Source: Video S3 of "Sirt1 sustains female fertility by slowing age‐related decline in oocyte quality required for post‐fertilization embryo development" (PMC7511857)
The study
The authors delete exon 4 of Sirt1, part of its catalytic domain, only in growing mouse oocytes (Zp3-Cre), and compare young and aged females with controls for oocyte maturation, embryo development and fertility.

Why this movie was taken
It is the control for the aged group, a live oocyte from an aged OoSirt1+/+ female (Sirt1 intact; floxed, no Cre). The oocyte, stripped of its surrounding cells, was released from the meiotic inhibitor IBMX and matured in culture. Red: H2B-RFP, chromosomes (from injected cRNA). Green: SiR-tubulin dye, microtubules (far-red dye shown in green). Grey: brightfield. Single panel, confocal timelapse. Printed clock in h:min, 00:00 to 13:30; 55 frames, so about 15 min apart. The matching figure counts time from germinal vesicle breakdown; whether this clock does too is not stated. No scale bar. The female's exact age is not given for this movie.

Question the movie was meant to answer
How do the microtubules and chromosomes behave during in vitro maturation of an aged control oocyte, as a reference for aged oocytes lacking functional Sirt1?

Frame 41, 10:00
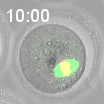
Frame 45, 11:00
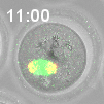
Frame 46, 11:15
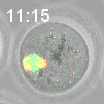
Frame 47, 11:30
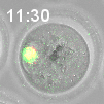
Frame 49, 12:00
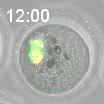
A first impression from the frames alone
Spindle starts backing away before anaphase is visible, then crosses the oocyte as homologues separate. Seen: between 08:15 and 09:30 the spindle sits toward one cortex. By 10:15 and 10:45 its centre has already drifted back while the chromosomes still form one mass. Between 10:45 and 11:00 it jumps roughly a quarter of an oocyte diameter along its long axis, the largest step between neighbouring frames. At 11:00 it lies close to where it first looked bipolar at 07:15, so the earlier approach was almost fully undone before the leading set reached the other cortex at 11:15. Established: in mouse oocytes migration is actin-driven, and actin pushing is renewed after anaphase onset. Inference: the slow retreat precedes visible separation, so an anaphase-triggered push alone does not explain it. Two phases are possible: weakening of the first push or anchorage, then a fast push from the other pole. My displacements are rough estimates from the contact sheets, and depth is unknown.

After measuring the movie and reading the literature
Egg spindle slides sideways, then lunges at anaphase
In one aged mouse egg the division spindle slid sideways before its chromosomes separated, then, as separation began, moved quickly across the flat image and put its polar body on the far side; the timing fits the known anaphase push, and only the direction is unusual.

Limits first: this is one oocyte (1 of 4 movies) in a maximum projection. The tests that the bold claim needs, z-stacks and actin or cyclin B1/securin reporters, cannot be run here, and the switch of leading pole did not repeat.

A mouse oocyte moves its first meiotic spindle off centre and, at anaphase, drives it into the membrane to make a small polar body. The first reader saw the spindle approach one side, back away before anaphase, then cross over.

The fast crossing is in the image. Chromosomes jump 18.4 px between 10:45 and 11:00, 0.27 of the diameter; no earlier step in the movie exceeds 5.7 px, and the surroundings hold still. The old near pole goes from 23.8 px right of centre to 7.7 px left by 11:15.

The retreat is not established. From 09:00 to 10:30 chromosomes turn 28° while their distance from the centre falls by an insignificant 0.05 radius. Across 20 settings the radial change is always slightly negative and never significant; the turn is significant in 16, and fails when the window starts at 09:30. The near pole was closer at 09:00 (6.1 px) than afterwards (8.3-9.8 px), a single-frame hint of retreat. At 10:45 the spindle has lengthened by a fifth and the plate has widened; Fig 5d calls that time 'Anaphase I'. So the last frame offered as pre-anaphase drift is early anaphase.

In other movies, S2 slides about 65° at constant radius and then jumps 15 px, but with its nearer pole leading; S1 turns while moving outward; S4 stays still. S2 also ends about 130° from its earlier azimuth, so a large change of side is a matter of degree.

The timing of the lunge fits work from this laboratory: Cdk1 loss raises formin-built F-actin and pushes the spindle at anaphase onset, with an eightfold acceleration (PMC6168559, PMC7341875). That this force acted here is inferred. The distance is well above their 12% mean, which counts against a plain match, unless rolling or streaming adds to it. Whether the drift preceded APC/C activation is untested.

Depth could change the picture. The spindle looks near end-on at 11:30, small bright patches lie inside the outline at 11:15-11:45 but not at 11:00, and cytoplasmic texture breaks up during the jump; flow did not tell rolling from streaming. The path may be an arc below the cortex.

What is left as new is the apparent side and pole switch in one oocyte.

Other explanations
(a) Tilt, depth or projection, about 0.5 as a contributor to the drift. For: fluorescence is a maximum projection; projected length falls from 29.5 px (08:00) to 24-26.3 px (08:30-10:30), compatible with about 30° tilt, and to 16.6 px at 11:30, near end-on; small bright patches lie inside the outline at r/R 0.67-0.74 at 11:15-11:45. Against: no patch above background at 11:00; tilt alone cannot move the centroid 18 px. A real shortening would also lower the length. Needed test, not possible here: z-stacks.
(b) Rolling of the oocyte in the zona, about 0.35 as a contributor to the jump. Before anaphase brightfield texture holds (zero-shift correlation 0.75-0.85, frames 37-44); it falls to 0.41 and 0.15 at 44->45 and 45->46. Local flow is mixed and does not separate rolling from streaming.
(c) First reader's model, loss of the first push or anchorage before APC/C activation, then a push from the other pole: about 0.1. The fast second phase has the right timing. Loss of anchorage is not shown: the near pole's projected distance is level at frames 38-44, although frame 37 is nearer (6.1 px). In the same laboratory's oocytes proteolysis begins about 6 h post-GVBD; this drift is at 7.5-9 h, but anaphase in this oocyte is later than theirs, so the order is untested.
(d) Pole identity: at 15 min intervals a spindle turned through 180° between frames would look like a pole switch; about 0.1, not testable.
(e) Aging effect: n=1 per group, other aged movie static; about 0.05.
(f) Stage drift or splice: below 0.03.

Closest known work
Nearest: PMC6168559 (opened, parts read): in MI mouse oocytes Cdk1 inactivation at anaphase onset drives formin F-actin and a second migration of about 8-9 µm, 12.1% of diameter. Same: timing and fast push. Differs: leading pole is named afterwards by which pole enters the membrane; no switch to the opposite side in the parts read.
PMC7341875 (opened, parts read): 3D tracking, steady speed before anaphase, then 8-fold faster within about 10 min; warns that 2D tracks misstate 3D distance. No side switch in the parts read.
PMC8448345 (not opened; abstract): MII spindle rotation. PMC6959240 (not opened; abstract): FMN2-driven start of MI migration. PMC4966953 (not opened; abstract): streaming in mouse oocytes.
Left as new: only the direction (apparent pole and side switch) in one oocyte.

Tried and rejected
My own claim of a steady 28° slide was narrowed: it depends on starting at frame 37 and is no longer significant from frame 39. Circle fits for S4 frames 49, 51, 52 are impossible (protrusion) and unused; S1 is not round and its fit changes at frame 40. The first all-colour tracker fragmented before frame 28 and was replaced. Flow at frames 44-48 did not separate rolling from streaming. A pale patch seen by eye at 11:00 was not above background (z=0.0). Searches for reversal, detachment and aged-oocyte spindle instability found no matching report; weak evidence of absence.

